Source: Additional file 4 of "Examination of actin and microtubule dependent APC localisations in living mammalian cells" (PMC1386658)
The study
The authors express the human tumour suppressor protein APC (adenomatous polyposis coli), full length or truncated and fused to GFP, in COS-7 cells (a monkey kidney line). They use time-lapse fluorescence microscopy to ask where the protein is in the cell and how it behaves. Earlier work had described APC clusters associated with microtubules near the cell edge.

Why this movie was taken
It is part of the basic description of full-length GFP-APC in untreated cells, and shows a small region of a cell at high magnification. There is one panel and one marker, GFP-APC, displayed here in inverted grey so that darker means more GFP-APC. Microtubules are not separately labelled. The black arrowheads were added by the authors to point at puncta they followed. Widefield fluorescence, 63x oil lens, 37 °C, one frame every 5 s; 11 frames, so about 50 s if none were dropped. The scale bar is unlabelled, probably 10 µm as in the matching figure.

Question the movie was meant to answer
How do individual GFP-APC puncta behave over time: do they move, in which direction, and does their appearance change?

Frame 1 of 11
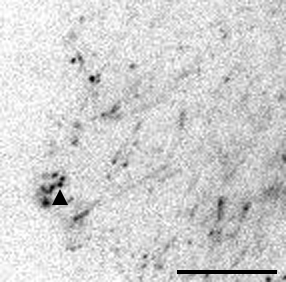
GFP-APC in this COS-7 cell is spread along the cell periphery in several forms: a crowded cluster of separate puncta at the margin, smaller groups further along it, and single puncta and short streaks deeper in the cytoplasm. The much weaker haze between them probably includes soluble or out-of-focus protein. The margin itself is inferred from where this haze fades beyond the clusters.

APC is a large scaffold, best known for promoting β-catenin destruction, but it also binds microtubules through its C-terminal region and EB1 at their growing ends. In other work, APC particles travelled along microtubules toward plus ends, probably through KAP3 and kinesin-2, and gathered at tips near the cell edge. Many streaks here run obliquely inward from the margin, as expected if APC decorates microtubules, although these are unlabelled. Each punctum, close to the resolution limit, probably holds many APC molecules, and overexpression may promote such assemblies.

The marked punctum sits on the inward side of the large cluster, among neighbours it could be leaving, joining or simply resting beside. One frame cannot tell these apart. Sampling every 5 s will test whether puncta make directed runs, outward or inward, or jitter in place, and whether they brighten, fade, merge or change shape.

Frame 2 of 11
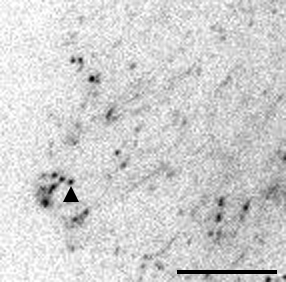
The marked GFP-APC punctum has left its place in the marginal cluster and moved inward, toward the cell interior, while its closest neighbours held position. That contrast rules out drift of the cell or stage. The step is about 1.1 µm if the bar is 10 µm, averaging roughly 0.2 µm/s over 5 s. The punctum stays compact and dark, so it travels as one assembly rather than dispersing.

Inward movement differs from the outward, kinesin-2-linked transport described earlier. If microtubule plus ends face the margin here, as is usual, a minus-end motor such as dynein could carry it, or it could ride a shrinking or sliding microtubule; in LLC-PK1 cells APC can stay on shrinking ends (PMC11617872). One step cannot separate these from a random jump.

It may not be the only mobile assembly. Of two puncta deeper in, one has shifted about 0.9 µm obliquely inward while the other barely moved, if their identities hold across 5 s. Two short streaks, one beside the cluster and one deeper, now resolve into paired puncta, so some streaks may be rows of assemblies rather than continuous APC along a microtubule.

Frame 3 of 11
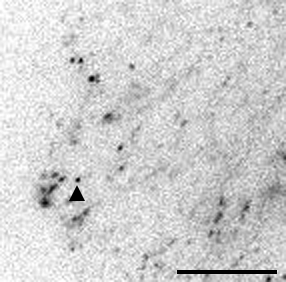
The marked GFP-APC punctum has taken a second step inward, so it now stands clear of the marginal cluster. It covered about 0.7 µm (0.14 µm/s), somewhat less than before, and stayed compact. Two steps in roughly the same direction make a random jump less likely and favour directed transport, though they don't identify the motor. The cluster's other puncta and the bright pairs further along the margin stayed put, so individual assemblies are mobile while their neighbours are held, perhaps by anchoring or paused motors.

Deeper in, the two puncta have drawn further apart. If their identities hold, the mobile one took a second, shorter step of about 0.5 µm obliquely inward, and the other moved about 0.4 µm the opposite way, toward the margin. Their paths are nearly parallel and follow the slant of many streaks, as expected for two-way traffic on aligned microtubules, although opposed motion could also reflect sliding filaments or short back-and-forth excursions. An elongated patch nearby became shorter and changed orientation; movement of its parts or a focus change could explain that.

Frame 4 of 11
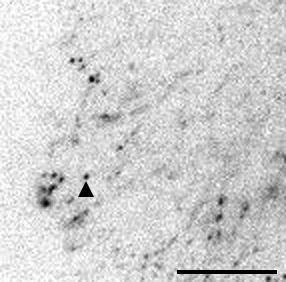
The marked GFP-APC punctum continues inward for a third step, about 0.9 µm (0.18 µm/s), and remains compact. Three successive inward steps of 0.7 to 1.1 µm now strongly favour directed transport over diffusion. The path bends slightly, which would fit a curved or shifting microtubule track, while the marginal cluster it left still holds its place.

Of the two deeper puncta, one has stopped, and it sits on a thin, faint line of GFP-APC running obliquely inward. The other, if it is the same assembly, has moved about 0.6 µm further toward the margin and become fainter, perhaps by losing APC or leaving focus. Several parallel lines are clearer now, consistent with weak APC decoration along microtubules, although a small focus change could also reveal them.

In the marginal group, a small punctum now lies beside one of a pair, which is weaker than before. An assembly may have split, or two overlapping ones separated.

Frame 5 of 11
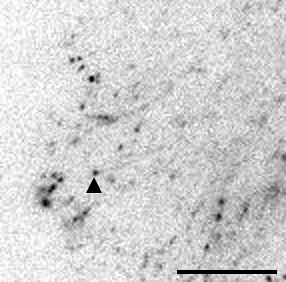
The marked GFP-APC punctum makes a fourth inward step, about 1.0 µm (0.2 µm/s), and stays compact. It has kept a similar speed for about 20 s without visibly pausing or reversing at this sampling, as expected for an assembly held on its track by a processive motor, or by a steadily moving microtubule.

A second directed run is under way far deeper in. One punctum has slipped about 1 µm obliquely toward the margin side, after a shift of about 0.5 µm in nearly the same direction in the interval before, while the bright pair beside it holds still. APC therefore moves in opposing directions in this region of the cell at similar speeds, probably along microtubules.

The halted punctum still holds its place, while a new compact punctum has appeared about 2.4 µm further inward, near the faint line that ran through the first. It may have travelled along that line, gathered there, or come into focus. The other member of that former pair may be the faint spot now about 0.9 µm nearer the margin. Another punctum has appeared near the elongated patch, without a clear source. The small punctum in the marginal group persists and is darker, so it is a real assembly. Some puncta in the large cluster have weakened in place.

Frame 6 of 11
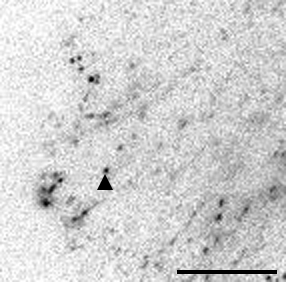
The marked GFP-APC punctum makes a fifth inward step, about 1.1 µm (0.22 µm/s), and remains compact and dark. It has now covered roughly 4.8 µm in 25 s with no visible reversal, so it is carried without obvious loss of APC, although the mover is still unidentified.

The punctum that appeared near the elongated patch has given way to a short streak about 0.8 µm along the margin, pointing at the strongest marginal punctum. It is probably the same assembly, blurred or stretched by movement along a track. The deep margin-bound punctum advances another 0.4 µm on its earlier heading.

Beside the marginal cluster, the paired puncta now lie on a thin line of GFP-APC that continues about 2 µm inward, and a longer parallel line shows deeper in the cell. Puncta and weak linear decoration can therefore share one track, probably a microtubule. APC may have spread along it, or the filament may have come into focus.

The halted punctum still holds. The one that appeared further inward is gone from its place; a fainter spot about 0.7 µm nearer the halted one could be it moving outward, but identity is uncertain. The elongated patch has broken into weaker pieces.

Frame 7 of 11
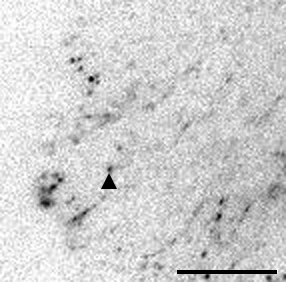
The marked GFP-APC punctum slows sharply: it moves only about 0.4 µm further inward (under 0.1 µm/s), less than half its usual step. It also looks weaker, and a faint spur of signal extends from its inward side. The carrier may have paused partway through the interval, met an obstacle or begun switching tracks, while the spur could be APC being drawn off along the track. One short step cannot show whether the run is ending.

Elsewhere transport goes on. The assembly moving along the margin is a compact punctum again, about 0.8 µm nearer the strongest marginal punctum, so the streak seen before was probably this assembly in motion. The deep margin-bound punctum advances another 0.5 µm.

Beside the marginal cluster, the two puncta keep their places but the gap between them has partly filled. APC may be lying along the probable microtubule between them, or small assemblies may be too close to resolve. Deeper in, a diffuse patch is replaced by a thin oblique streak, while the long line noted before has become patchy. Lines appearing and fading together suggest that filament movement or small focus changes contribute. The large cluster and the strongest marginal punctum remain in place.

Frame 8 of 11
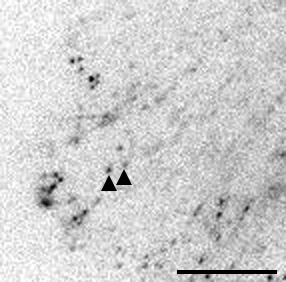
The marked GFP-APC assembly has probably split: one part has halted, while a fainter part has gone ahead. The original punctum shows no further inward movement, so its slowdown has become a pause, and a second, weaker punctum now sits about 1.6 µm further inward, where the authors add a second arrowhead. The inward spur of the last frame, now gone, fits a fragment pulling away. If so, it averaged about 0.3 µm/s, somewhat faster than the parent's earlier run. Motors might have pulled part of the assembly free while the rest stayed attached to the probable microtubule. A separate punctum coming into focus could look the same: the separation fell between frames, and the parent has lost less signal than the new punctum carries.

In the marginal group, the assembly that has been running along the margin takes a third step, about 0.6 µm, and now sits about 0.8 µm from the strongest punctum without merging. Its run of roughly 2.2 µm in 15 s has added a new member to an existing group, so marginal groups can grow by delivery. The deep margin-bound punctum moves about 0.6 µm more. Beside the cluster, the row's two puncta are again slightly better separated, in unchanged positions.

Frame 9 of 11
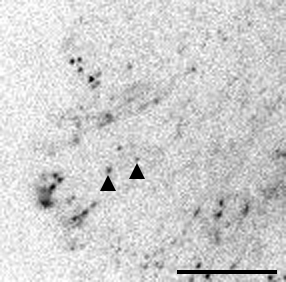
The leading GFP-APC fragment keeps travelling inward while its parent stays put, which strengthens the case for a split. The fragment advanced about 1.3 µm (0.26 µm/s), roughly continuing its earlier path, and now sits about 3 µm from the parent. A punctum that had merely come into focus would have no reason to extend the same run, although a separate assembly already travelling that track could, and the separation itself was not captured. The parent remains weaker than during its run, so mobile and held APC can probably come from one assembly: an active motor may carry the small part while the rest is tethered or has lost productive motor engagement.

The deep punctum takes another margin-ward step of about 0.6 µm, bringing its run to roughly 3.5 µm in 30 s (0.12 µm/s), slower than the marked punctum's inward run. The assembly delivered to the marginal group stays where it stopped.

Beside the marginal cluster, a third punctum on the oblique line is darker and perhaps 0.7 µm nearer the other two, so the three now form a row, as expected on a shared microtubule. Deeper in, two thin parallel lines with puncta along them have become clearer; APC may decorate these tracks, but slight refocusing could also reveal them.

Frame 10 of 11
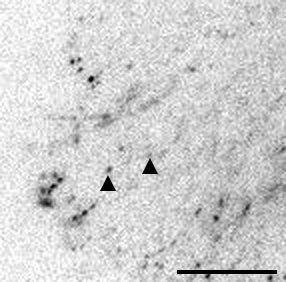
The leading GFP-APC fragment appears to continue inward while fading almost into the cytoplasmic haze, and its parent stays paused. Under the authors' arrowhead, only a faint spot remains, about 1.4 µm further on (0.28 µm/s) and over 4 µm from the parent. Its steady speed and heading fit continued motor transport, but at this contrast its identity rests largely on the extrapolated path. The fragment may be shedding APC, leaving focus or bleaching. Bleaching alone is unlikely, since many other puncta stay dark. The parent has become more elongated, along an oblique line running inward, as if the held APC were being stretched or beginning to spread along its track.

The deep punctum that had been running toward the margin side has now stopped, though it lies close to the scale bar, which could hide a small further step. Runs in both directions can thus end in a halt.

The three puncta beside the cluster keep their row, so APC assemblies can also stay put on a probable microtubule. Part of the large cluster's diffuse patch now resolves into separate puncta, through rearrangement or sharper focus. Deeper in, one punctum of a pair has shifted about 0.5 µm while its partner weakened in place; one step cannot establish transport.

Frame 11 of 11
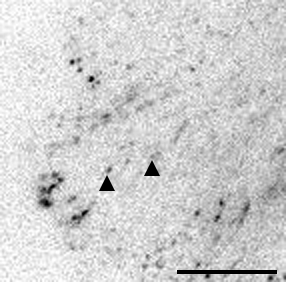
The leading GFP-APC assembly has slowed and spread, so its inward run may be ending. Its signal is now a faint, diffuse patch, at most about 0.6 µm from the previous spot, or roughly 0.1 µm/s against nearly 0.3 before. It may be pausing, dispersing or losing its track, although so weak an identity remains uncertain. The parent is still held, dimmer and clearly elongated obliquely inward. A new faint punctum about 2 µm ahead of it, roughly on the same route, could be a second fragment or unrelated APC.

The deeper punctum that had sat still for many frames has faded, and another faint spot lies about 1 µm further inward; it may have dispersed, split or left focus.

Beside the marginal cluster, the row has changed: its inner punctum has nearly vanished while the middle one has lengthened, consistent with merging or spreading along the probable microtubule. Deeper in, a straight streak about 2.5 µm long becomes distinct, through APC decoration or refocusing.

Over about 50 s, then, GFP-APC assemblies can run inward, toward the margin side or along the margin, then pause, and one probably splits, while most marginal neighbours stay anchored. The motors and tracks remain unidentified.

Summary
APC is a scaffold that binds microtubules. In other work it is carried outward with kinesin-2 (PMC4895226), and it can also stay on shrinking microtubule ends (PMC11617872). Here GFP-APC forms compact assemblies, probably of many molecules each, and most of those at the margin hold their place for the whole 50 s. One assembly leaves the marginal cluster and runs inward about 4.8 µm in 25 s (roughly 0.2 µm/s), with no visible pause or reversal. It slows by 30 s, then halts. From 35 s a weaker assembly appears ahead of it and continues along the same course at nearly 0.3 µm/s, so the original probably split. By 50 s this leading part is a faint, diffuse patch about 4.5 µm from the halted parent, which has itself dimmed and elongated. Two other assemblies also make directed runs: a deep one slides about 3.5 µm toward the margin side, and another moves about 2.2 µm along the margin to join an existing group. These sustained runs fit motor transport along microtubules, perhaps by dynein for the inward one, but sliding, growing or shrinking filaments remain possible. Faint lines carrying puncta probably mark microtubules, although some come and go with focus.

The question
GFP-APC puncta can move, and in more than one direction. The marked one runs inward in a nearly straight path (frames 1 to 6), slows (frame 7) and halts (frames 8 to 11), while the presumed fragment continues inward (frames 8 to 10). A deep punctum moves obliquely toward the margin side (frames 3 to 9, about 0.12 µm/s) and stops; another travels along the margin (frames 5 to 8, about 0.15 µm/s) and stays where it arrives. Most cluster puncta do not travel. Appearance changes too: the marked punctum stays compact while running, weakens and shows an inward spur as it slows (frame 7), and is clearly elongated by frames 10 and 11. Because the separation falls between frames 7 and 8, the parent loses less signal than the fragment carries, and the fragment is nearly lost by frames 10 and 11, the split and its later fate are less certain. Three runs cannot give frequencies.

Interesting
First, the weaker leading part moves somewhat faster than the parent did, and leaves while the parent is halted. APC assemblies may contain separable units with their own motors, the larger part being tethered. Confidence is moderate for the split and low for the speed difference. Imaging at several frames per second, with summed intensity before and after and focus controlled, would test both.

Second, one punctum leaves the cluster while neighbours less than a micron away stay, and a different marginal group gains a member that then stays. Capture and release may be controlled for each assembly, by anchors or by motor engagement. The difference in mobility is clear, its cause a guess. Labelled microtubules, dynein inhibition and photoactivation of single puncta would help.

Third, two puncta beside the cluster hold fixed places on one line while the signal between and beyond them varies, and a third joins their row and nearly vanishes by the end (frames 9 to 11). APC may exchange between assemblies and the microtubule lattice, but focus or unresolved movement could mimic this. Confidence is low. TIRF with a microtubule marker and photobleaching along the line would tell.

